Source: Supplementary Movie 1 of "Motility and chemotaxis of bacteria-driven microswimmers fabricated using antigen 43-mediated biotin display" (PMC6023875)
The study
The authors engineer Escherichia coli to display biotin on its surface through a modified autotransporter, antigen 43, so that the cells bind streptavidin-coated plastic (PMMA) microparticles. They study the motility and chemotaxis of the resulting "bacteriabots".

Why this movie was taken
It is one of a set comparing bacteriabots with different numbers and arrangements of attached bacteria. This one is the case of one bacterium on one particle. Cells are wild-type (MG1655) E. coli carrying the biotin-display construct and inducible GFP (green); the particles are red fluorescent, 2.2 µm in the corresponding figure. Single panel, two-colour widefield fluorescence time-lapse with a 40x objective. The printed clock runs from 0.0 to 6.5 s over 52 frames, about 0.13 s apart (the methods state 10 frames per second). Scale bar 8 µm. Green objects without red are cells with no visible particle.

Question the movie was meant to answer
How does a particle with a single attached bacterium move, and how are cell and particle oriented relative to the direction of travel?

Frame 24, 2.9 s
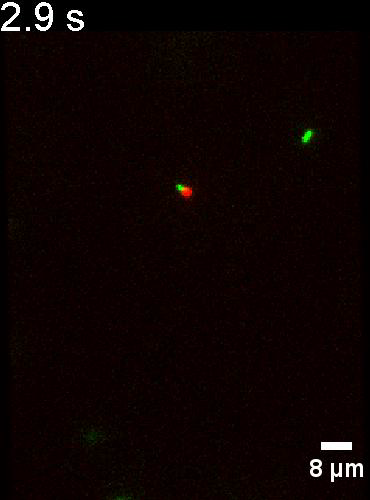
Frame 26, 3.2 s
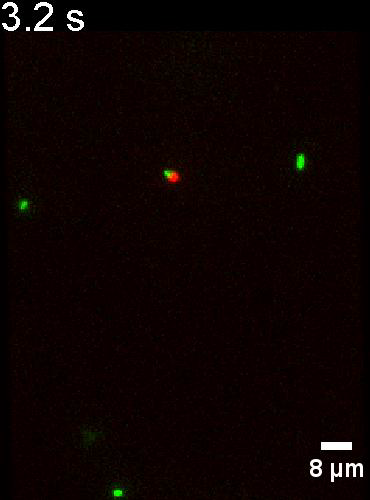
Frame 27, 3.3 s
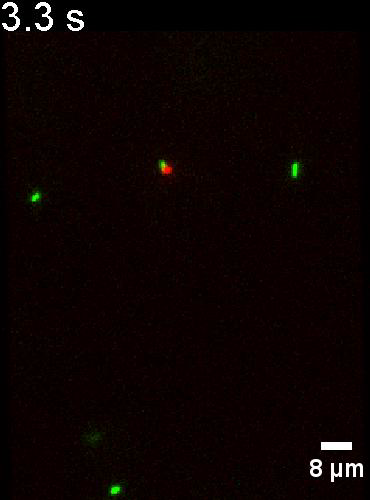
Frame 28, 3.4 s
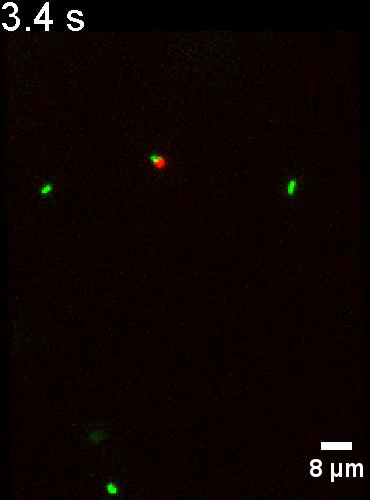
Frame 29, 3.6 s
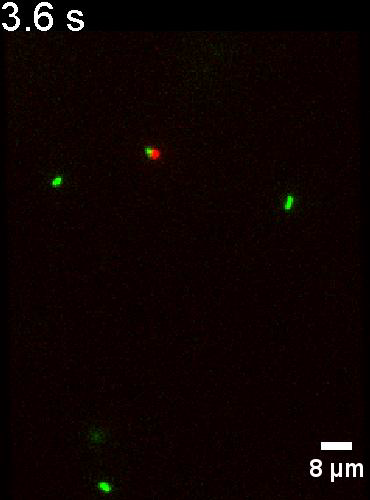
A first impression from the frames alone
The flank-to-flank swing follows a repeating five-frame pattern, suggesting a stable rotation rate recoverable despite undersampling. The notes treat the swings as arbitrary phases and take the breaks in alternation (3.6 s, 4.2 s) as evidence against a true beat. Read in order, the breaks look regular. The cell is on one flank, other, one, other, one in frames 24-28, and nearly the same series recurs in 29-33 and 34-38, with a doubled frame at 28/29 and 33/34. In frames 41-43 the pattern still roughly holds, but by frame 44 it has slipped. A steady oscillation sampled at about 0.4 cycle per frame gives this series. With about 0.13 s between frames (about 7.8 frames/s), the apparent rate is near 3 Hz. The true rate would be 3 Hz or one of its aliases (near 5, 11, 12.5, 19, 20 Hz and so on), and the slow slip would mean a small frequency drift. Counter-rotation of an oblique rigid pair against its bundle would explain it, and the added bead drag would be expected to make rotation slower than in a free cell. Clear cell lobes in single frames may also rule out the fastest aliases if the exposure was long. Angles are rough, by eye, and some frames are not shown.

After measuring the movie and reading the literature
A bead-towing bacterium swings with a regular beat
In the one movie of a single E. coli towing one bead, the pair swings from side to side at a regular 0.41 cycles per camera frame during its straight run, which fits a slow roll of roughly 3 (or 4 to 5) turns per second, but the camera is too slow to prove the true rate or that it is a roll.

What is missing comes first. Only 1 of the 6 movies shows one normal cell on one particle, so this is one pair and one run. Exposure is not stated in the passages read, and no fast movie exists, so the true rate and the cause cannot be tested here.

An E. coli cell swims by spinning a flagellar bundle, and its body rolls the other way to balance the torque. If a bead makes the body lopsided, the roll appears in a flat image as a swing from flank to flank. The first reader proposed that these slowly sampled swings follow a regular five-frame rhythm.

The rhythm is there. I measured the cell-to-bead vector in every frame. In frames 24-47 its sideways part has one peak at 0.414 cycle per frame, R2 0.68, shuffle p 0.002. A search over all windows, correcting for that choice, finds frames 13-48 at 0.415 with p below 0.001, and a fixed travel axis gives the same peak. The bead's own track agrees; the cell's own track does not. A constant rate matches 22 of 24 flank positions and most of the slip near frame 44, so no drift is needed.

Several results weaken it. Alternating noise with memory as strong as inside the run gives a scan-corrected p of 0.14. A fit to the last half-run failed to predict the first. The opening turns, the last 17 frames and a single fit to all 52 frames show no line, and a cruder measurement was not significant.

At the printed clock the rate is 3.25 Hz or an alias at 4.6, 11, 12 Hz and so on. Rolling the bead takes about ten times the drag of a bare cell; 3-5 Hz needs about 0.8-1.5 pN um, near the 0.7 pN um used for similar swimmers, while 11 Hz needs 2.8 or more. The bead's slight elongation suggests about 50 ms exposure, at which faster rolls would smear the cell, and it is not smeared. Both arguments rest on assumptions. No depth signal was found, so rocking in the plane remains possible.

An elongated cell in Movie 6 flips nearly every frame for about two seconds; this is a different object and close to plain alternation. None of the 4 multi-cell movies shows a stable line.

The paper reports pulling and speed, not swing or roll, though its model includes body rotation. Helical bead motion and body counter-rotation are known. What is new is a modest single case.

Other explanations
1. Irregular, alternating short-memory swing. For: scan-corrected p 0.14 against lag-1 memory -0.54; one half-fit failed. Against: lag-5 and lag-10 recurrence, phase held within about 25 deg in windows starting at frames 17-41. 15%.
2. In-plane rocking or bundle wobble without a full roll. For: no depth signal. Against: depth tests here are weak. 12%.
3. Faster alias of the roll, 11 Hz and up, including the free-cell rate near 20 Hz. For: exposure unstated in passages read. Against: blur and torque estimates, both resting on assumptions. About 6%, inside the 70%.
4. Artefact (free cell, travel-axis filter, timing, window choice). Against: frames 33/34 removed, fixed axis, and a scan over windows all keep the line; the printed clock is even. 3%.

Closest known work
Nearest, PMC5604384 (opened): helical or near-helical tracks of bacteria-driven microbeads; cites Edwards et al. for one S. marcescens on a 5 um bead; motor reaction torque (0.7 pN um) estimated from helix period. Same: steady force plus torque gives periodic motion of a loaded bead. Left as new: the cell-to-bead angle of one E. coli on a 2.2 um bead, with an apparent rate.
PMC6126814 (opened): body wobble from an off-axis bundle and body angular velocity from flicker in free Salmonella; no bead.
Not opened: PMC7522084 (E. coli high-speed tracking, abstract), PMC12203475 (minicell biohybrids, opening only). PMC1855780 (Darnton 2007) unavailable.

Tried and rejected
- Exact five-frame cycle: 0.400 fits worse than 0.414, and the constant 0.414 explains most of the slip, so the proposed drift is not needed.
- One fit to the whole movie, the early turns and the last 17 frames: not significant.
- Depth (quadrature) test with brightness, width and length: nothing; power known only for length, and a steady cone would not change length.
- Blur to settle aliases: works only if exposure is near 0.4 frame; 3.25 and 4.6 Hz are not separated.
- Cruder angle with a 9-frame high pass: same peak, p 0.20.
- A check returned no output and was rerun as a check.

